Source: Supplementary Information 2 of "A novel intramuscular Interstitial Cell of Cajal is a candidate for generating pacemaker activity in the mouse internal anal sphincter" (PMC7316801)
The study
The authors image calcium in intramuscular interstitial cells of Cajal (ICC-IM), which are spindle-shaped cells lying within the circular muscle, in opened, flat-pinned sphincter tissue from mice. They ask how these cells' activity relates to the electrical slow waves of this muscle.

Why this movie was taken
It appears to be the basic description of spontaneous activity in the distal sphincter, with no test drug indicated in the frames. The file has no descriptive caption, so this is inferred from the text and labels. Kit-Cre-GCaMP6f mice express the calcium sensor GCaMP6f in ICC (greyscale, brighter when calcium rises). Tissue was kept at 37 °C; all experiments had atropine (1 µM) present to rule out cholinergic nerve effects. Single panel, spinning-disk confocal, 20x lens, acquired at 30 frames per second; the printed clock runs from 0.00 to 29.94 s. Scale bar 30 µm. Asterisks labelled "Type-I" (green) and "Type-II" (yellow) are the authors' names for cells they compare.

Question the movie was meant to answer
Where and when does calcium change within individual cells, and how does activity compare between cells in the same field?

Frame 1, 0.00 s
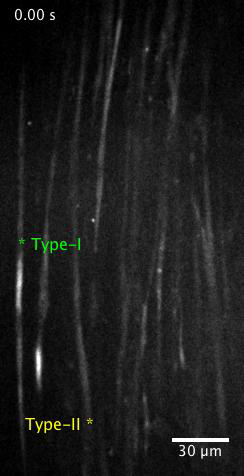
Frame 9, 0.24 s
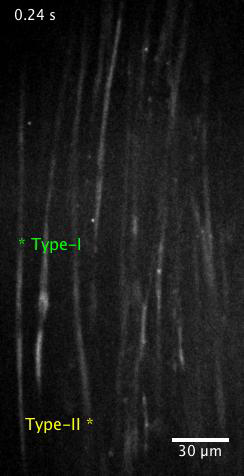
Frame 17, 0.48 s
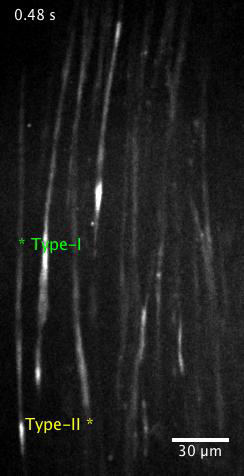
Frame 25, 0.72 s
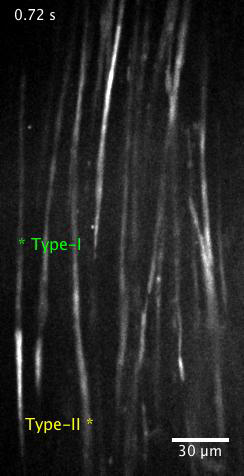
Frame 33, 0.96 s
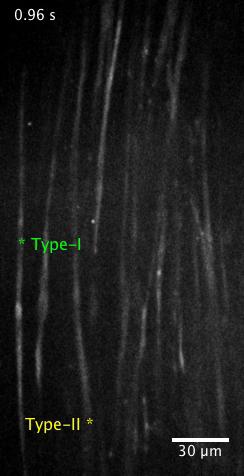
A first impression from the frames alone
Two steady, unlocked calcium rhythms in what looks like one ICC-IM. Tracking shows the tip firing 46 times at about 0.65 s while the swelling and opposite process fire once per shared cycle at about 0.94 s. Their order keeps reversing and no tip wave is seen crossing the neck. The ratio of about 1.44 drifts rather than settling at a simple lock. If this is one cell, its tip takes no visible reset from about 32 presumed depolarisations, so the tip's release clock would be nearly voltage-insensitive while the body follows the network. The authors' two cell types could then be regions or states of a cell. Two overlapping cells are the main alternative.

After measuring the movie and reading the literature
Cell tip keeps own rhythm, nudged by network
In one profile in one recording, which may be a single sphincter cell or two cells end to end, the tip flashes with calcium every 0.65 s while the rest follows the tissue's shared 0.94 s beat; the tip never locks to that beat, but its timing shifts by a few hundredths of a second depending on when the beat arrives.

What cannot be tested comes first: this movie has no cell fill, no z-stack, no voltage trace and no drug. It cannot say whether the profile is one cell or two, or how the network acts on the tip. The evidence is one profile in one 30 s recording.

Interstitial cells of the mouse anal sphincter are sorted into Type I, with local unsynchronised calcium events, and Type II, with whole-cell events shared across the tissue. Beside the labelled Type-I cell lies a profile showing both. Its swelling and upper process rise 32 times with the shared 0.94 s beat (phase concentration 0.94 and 0.99). Its tip fires 46 times at 0.648 s, with 5.5% variation and no locking (0.07). The first reader's observation stands.

Waves start at the outer end of the tip and run to the neck (43 of 46), where signal identity changes over about 8 um. In 13 usable chances none crossed (0 of 5 and 0 of 8). At the dim gap of the Type-I cell, far-side activity followed in 10 of 16 upward cases, above chance, but 6 of 8 downward cases were not; the same automatic test at the neck was uninformative. The outline is continuous in quiet frames. I lean to two abutting cells, at about 60%.

One part of the interpretation fails. The tip is not indifferent to the network: its intervals are about 0.67 s when the shared rise comes in the first half of its cycle, 0.605 s in the last quarter (only 6 events) and 0.646 s without one. Both halves of the movie agree. Tissue motion could fake this, so I simulated an unmodulated clock with the measured motion and brightness change: 0 of 150 runs reached the observed size, and 0-2% at 1.5 times the motion. Much larger assumed brightness changes (20%, against under 4% measured) with 2-3 times the motion could. Rows at the tip's edges show no effect. Stretch by contraction remains possible.

Two other structures have local sites firing extra events (41 against 32), but both stay phase-grouped, so the unlocked clock does not repeat. The labelled Type-I cell gives mixed results at four sites, so I make no claim about Type I cells in general.

Fig. 1A shows this profile unboxed, and no figure opened analyses it. The paper already shows local firing beneath the Type II rhythm under block, and independent firing sites are known elsewhere. What is left as new is small: an unlocked but phase-nudged tip clock, in one profile. A cell fill, and phase analysis before and during nifedipine, would decide it.

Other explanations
1. One cell with two clocks (about 35-40%). For: continuous outline; blocked Type II cells show local Type-I-like firing; 2 other structures here fire extra local events. Against: those 2 stay phase-grouped and the tip does not; 0 of 13 crossings.
2. Tip wholly unaffected, as first proposed (about 10-15%). For: no locking. Against: phase-dependent intervals, in both halves. The first reader's own refuting result, systematic advance or delay, is met for 'no visible reset', though the shifts are small and no full reset occurs.
3. Motion or focus artefact makes the phase effect (about 15-20%). For: the tip moves about 3 px peak to peak with the beat; peak brightness follows network phase (R2 0.31-0.51, but only +/-2.5-2.8%); assumed 20% brightness with 2-3x motion would suffice; reversed motion correction weakens peak timing to p 0.01-0.03. Against: 0 of 150 simulations at measured size; correction strengthens the effect.
4. Stretch from each contraction rather than voltage: not separable.
5. Bleed-through of body light: unlikely (unique share 0.001-0.002 at y 356-364).
6. Tip drives body: not detected (p 0.12 and 0.47).

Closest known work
Nearest: PMC7316801 (source, opened). Same: both behaviours, and local firing beneath the Type II rhythm when L-type channels or ANO1 are blocked or the membrane is hyperpolarised. Left as new: one profile showing both at once in control, an unlocked regular tip clock, and phase-dependent tip intervals.
PMC7806270 (colonic ICC-SM; passages opened). Same: several firing sites per cell, organised by voltage-dependent Ca2+ entry. Differs: activity entrained; no site with its own steady unlocked period in the passages read.
PMC5900014 (ICC-DMP; passages opened). Same: firing sites uncoordinated within cells, read as no voltage-dependent regulation. Differs: stochastic, no slow-wave phase analysis.
PMC10844222 (anal sphincter smooth muscle TMEM16A; passages opened). Suggests Type II transients may originate in smooth muscle; no subcellular ICC timing in the passages read.
The search covers open-access titles and abstracts only, so absence is weak evidence.

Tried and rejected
Simple locking (none). Tip influence on body (not detected). Finding a boundary in quiet, tip-only and body-only averages (none resolved). Automatic crossing test at the neck (uninformative). Network-phase component at the tip's two ends as calcium (edge motion can give it). Small p-values for tip against network at concentration 0.07 are not used: shuffling intervals changes the drift. My first artefact comparison set uncorrected simulations against corrected data; redone like with like. A stress run at 2-3x motion and assumed 20% brightness went against the claim, and its 40% settings failed before giving results; measured brightness change is under 3% at the peak and under 4% at the trough. Labelled Type-I cell, four sites: p 0.03, 0.24, 0.05, 0.52, so phase dependence is not claimed for Type I cells in general.

